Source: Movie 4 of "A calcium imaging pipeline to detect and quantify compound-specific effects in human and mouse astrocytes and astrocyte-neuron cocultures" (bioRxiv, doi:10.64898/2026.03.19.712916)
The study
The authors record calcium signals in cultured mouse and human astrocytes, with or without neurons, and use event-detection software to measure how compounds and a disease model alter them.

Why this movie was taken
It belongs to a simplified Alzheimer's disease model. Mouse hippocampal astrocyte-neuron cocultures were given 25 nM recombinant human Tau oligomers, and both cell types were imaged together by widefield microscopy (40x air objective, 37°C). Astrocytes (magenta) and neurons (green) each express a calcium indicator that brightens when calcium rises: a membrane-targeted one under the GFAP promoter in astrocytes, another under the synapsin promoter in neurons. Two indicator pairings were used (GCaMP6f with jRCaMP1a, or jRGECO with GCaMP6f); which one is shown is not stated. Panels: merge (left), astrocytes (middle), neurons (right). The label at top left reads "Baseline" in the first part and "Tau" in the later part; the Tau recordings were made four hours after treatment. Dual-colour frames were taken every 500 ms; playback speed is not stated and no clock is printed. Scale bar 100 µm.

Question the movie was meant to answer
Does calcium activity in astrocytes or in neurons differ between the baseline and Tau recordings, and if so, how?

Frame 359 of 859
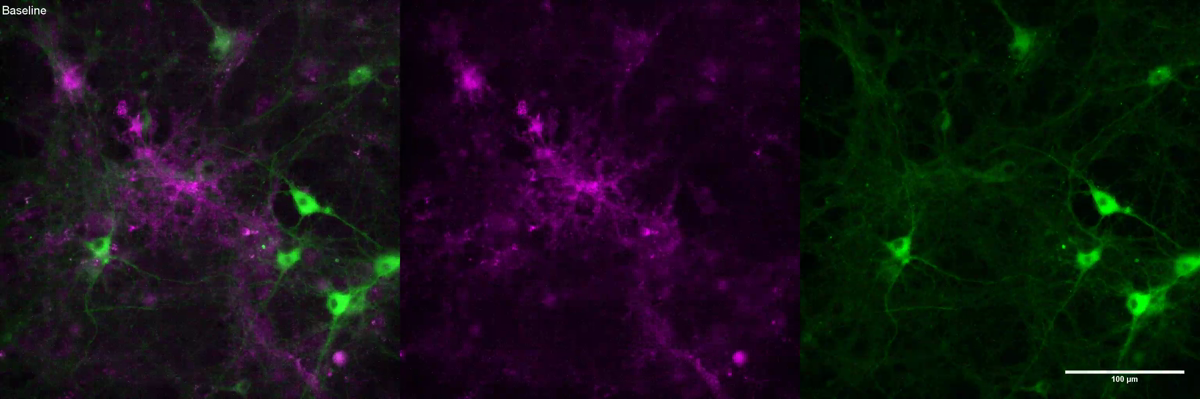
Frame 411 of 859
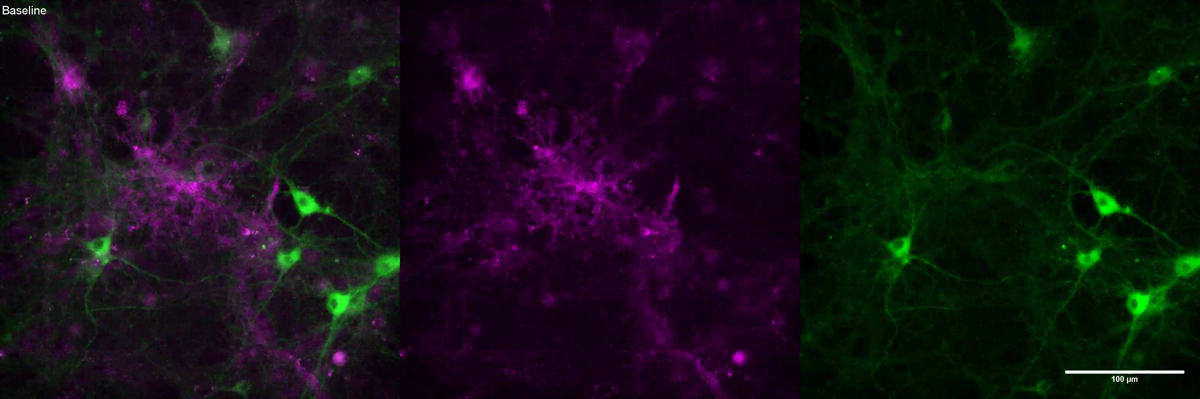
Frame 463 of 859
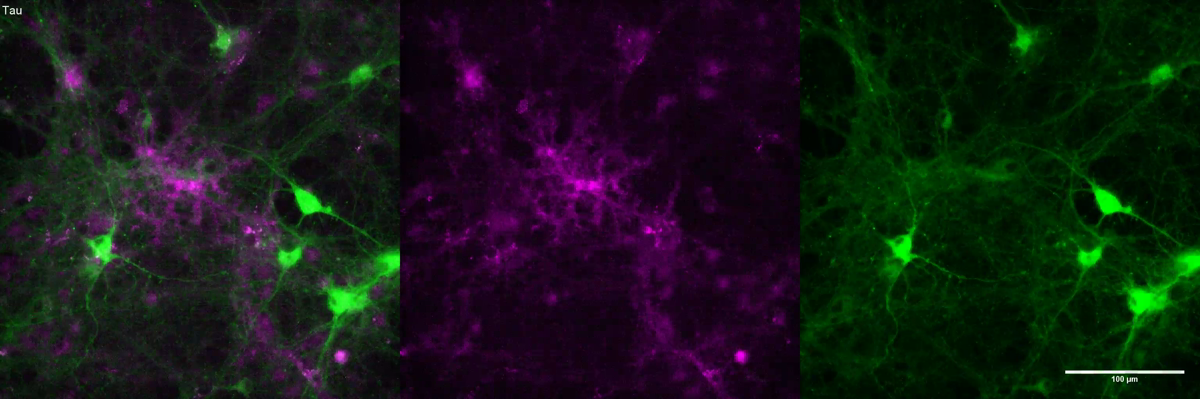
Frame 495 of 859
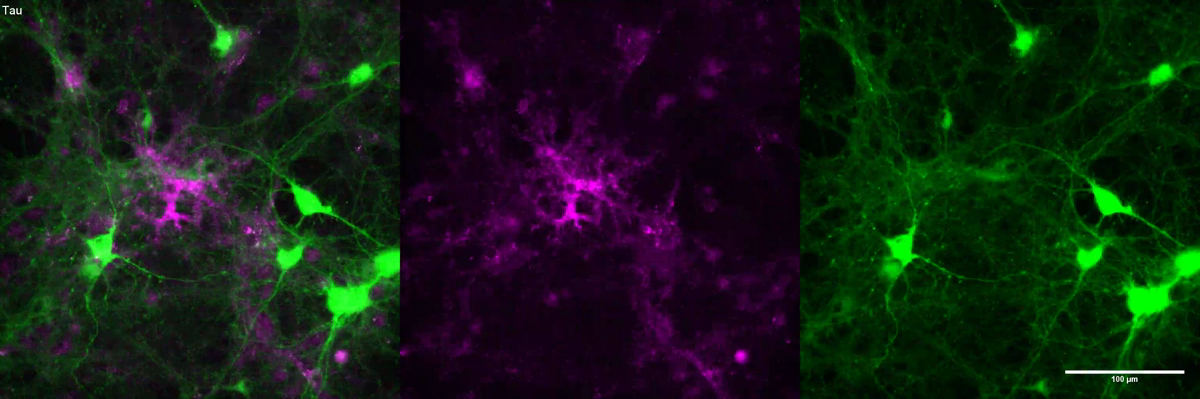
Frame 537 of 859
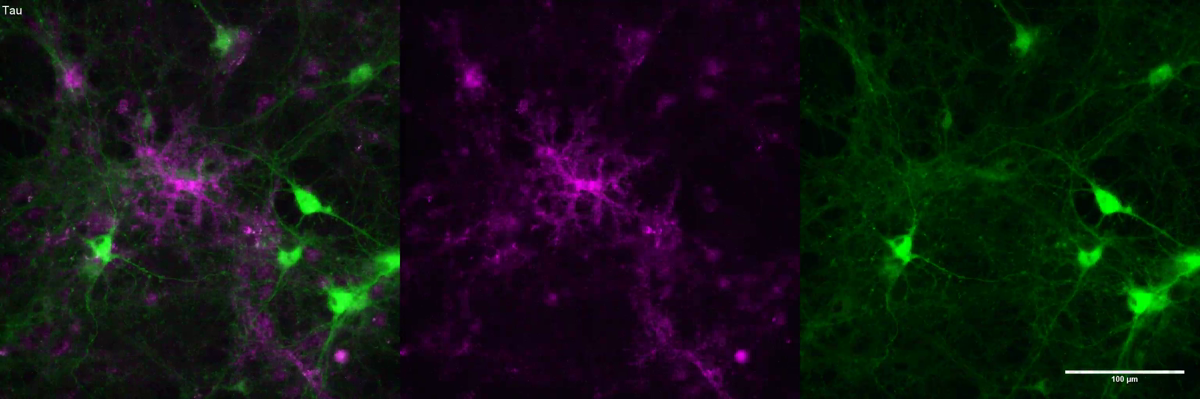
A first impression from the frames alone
Prominent astrocyte flares occur in the seconds before neuronal bursts, more often than the two noted. Seen: the upper-left branch is lit at 359 before the burst at 361; the process beside the triangular neuron at 403-411 before 413; the arbor's centre at 489-493 before 495; and a dense patch beside the triangular neuron at 733-735 before the burst that starts by 736. The summary lists only two such cases and tests only the post-burst window. Inference: astrocyte calcium may raise local excitability, or both cells may respond to unseen pre-burst synaptic release. Astrocyte events are frequent, so coincidence is a serious rival.

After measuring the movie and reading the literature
Astrocyte flares before neuron bursts match chance
In one recording, four astrocyte calcium flares light up shortly before the neurons fire together, but flares of the size reached before firing are no more common then than chance predicts, and the clear timing link is that astrocytes brighten after the neurons fire.

The test that would show cause, driving an astrocyte and watching for a burst, cannot be run on a movie. What can be asked is whether astrocyte flares precede neuronal bursts more often than chance in this one field.

The first reader's four flares are there. The upper-left branch, the process beside the triangular neuron, the arbor centre and the dense patch brighten before the bursts at 361, 413, 495 and 737, while the neurons stay flat until the burst frame.

Four cases are not an excess. Counting size in the first two kept frames, flares of at least 300 pixels began within four frames of 4 of 26 bursts; shifted burst times gave 5.0. A fairer test rotates flares only within the later part of each interval, away from the previous burst's response. It gives 2 of 15 against 1.0 expected (p=0.26) and would catch a flare added before 40% of bursts 80% of the time.

One result went the other way. Of only four late-interval events that eventually reached 1,000 pixels, three began four frames before a burst (p=0.004-0.011, uncorrected). But eventual size includes growth after the burst. Before it, those three events covered 303, 93 and 645 pixels, so they were not unusually large flares at the time the neurons fired. Of ten late-interval events of at least 600 pixels, six had no burst for another 16-58 frames. Area-weighted onset in the last two kept frames is also above control, though not significantly (p=0.14-0.29). A rare influence therefore remains possible.

The clear effect runs from neurons to astrocytes in time. Around 13 isolated bursts, median astrocyte active area is flat at 79-183 pixels and then 704-984 pixels about two to five seconds later. The same detection finds this excess after bursts. That astrocytes are responding to transmitter is inferred.

The source paper plots these events. The bottom row of Fig. 6N fits the movie's bursts to within half a second and appears to be this recording; events lie just before the four lines concerned. In the other two baseline rows events cluster after the lines, by eye; under Tau one is weak. I found no timing analysis in the text read.

The nearest paper, PMC2854117, showed by evoking astrocyte calcium that it promotes seizure-like discharge in slices. This movie adds no comparable support, and nothing here is established as new.

Limits: one field, about one second between decoded frames, and a compressed display movie whose encoder refreshes at bursts. The best reading is coincidence, about 80% likely.

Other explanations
1. Astrocyte calcium helps trigger some bursts (about 8%). For: order in 4 cases; >=1000 px full-size result; slice precedent (PMC2854117). Against: no excess by pre-burst size; three of ten large late flares, not most, closely precede a burst; no perturbation.
2. Both cells respond to unseen pre-burst release (about 7%). For: roughly 1 s sampling. Against: neuronal signal flat until the burst; no astrocyte excess to explain. Untested: needs synaptic or glutamate signal.
3. Codec or display effect materially altering timing (about 5%). Background change is 0.20-0.26 before bursts and 0.70 at the burst frame, so the encoder refreshes at bursts; weak earlier changes could be shifted to the burst. The four visible flares were not hidden.
4. Neuron-to-astrocyte bleed-through: predicts zero-lag neuronal shapes, not earlier flares in astrocyte processes; unlikely for the four flares. Its share of the post-burst rise was not measured, although that rise peaks seconds after the burst onset.

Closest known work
Nearest: PMC2854117 (passages opened). Entorhinal slices; astrocyte calcium promotes seizure-like discharge; in 6 experiments 10 of 15 ictal events were linked by Monte Carlo to a preceding evoked astrocyte rise; brief interictal discharges showed no astrocyte change. Same: question and chance control. Differs: evoked, seizure model; here spontaneous bursts, no lead beyond chance, and astrocytes do brighten afterwards.
PMC5519671 (passages opened): in vivo slow waves; no lag between astrocyte and neuron transients, though broader astrocyte recruitment appears earlier during anaesthesia. Here astrocytes lag by seconds.
PMC3198395 (passages opened): respiratory slices; spontaneous astrocyte calcium not phase-locked to neuronal bursts; a preceding rise after uptake block was judged non-causal. Agrees with no lead; differs in having no post-burst signal.
PMC6351728 (opened; only its abstract returned): culture dataset, no lead result seen.
PMC8153059, PMC5637115: search openings only.
Left as new: nothing established.

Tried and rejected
Could not be run: driving or silencing an astrocyte; replication in another dual-colour movie (none supplied).
Run without a significant pre-burst excess: thresholds 12, 20, 30; count and area weighting; baseline and Tau apart; first-two-frame size; long-interval bursts (descriptive); percentile baseline and frame-difference detector (descriptive).
Run with a nominal excess: full size >=1000 px within intervals (and onset count >=600 px, p=0.044), attributed to growth after the burst.
The first shifted-time test had poor power (20% for a flare added before 40% of bursts) and its null includes post-burst windows; the within-interval test (80%) replaces it as the main test.
Registration shift about 1.4 px between recordings, splice at 431 excluded; no repeated frames.

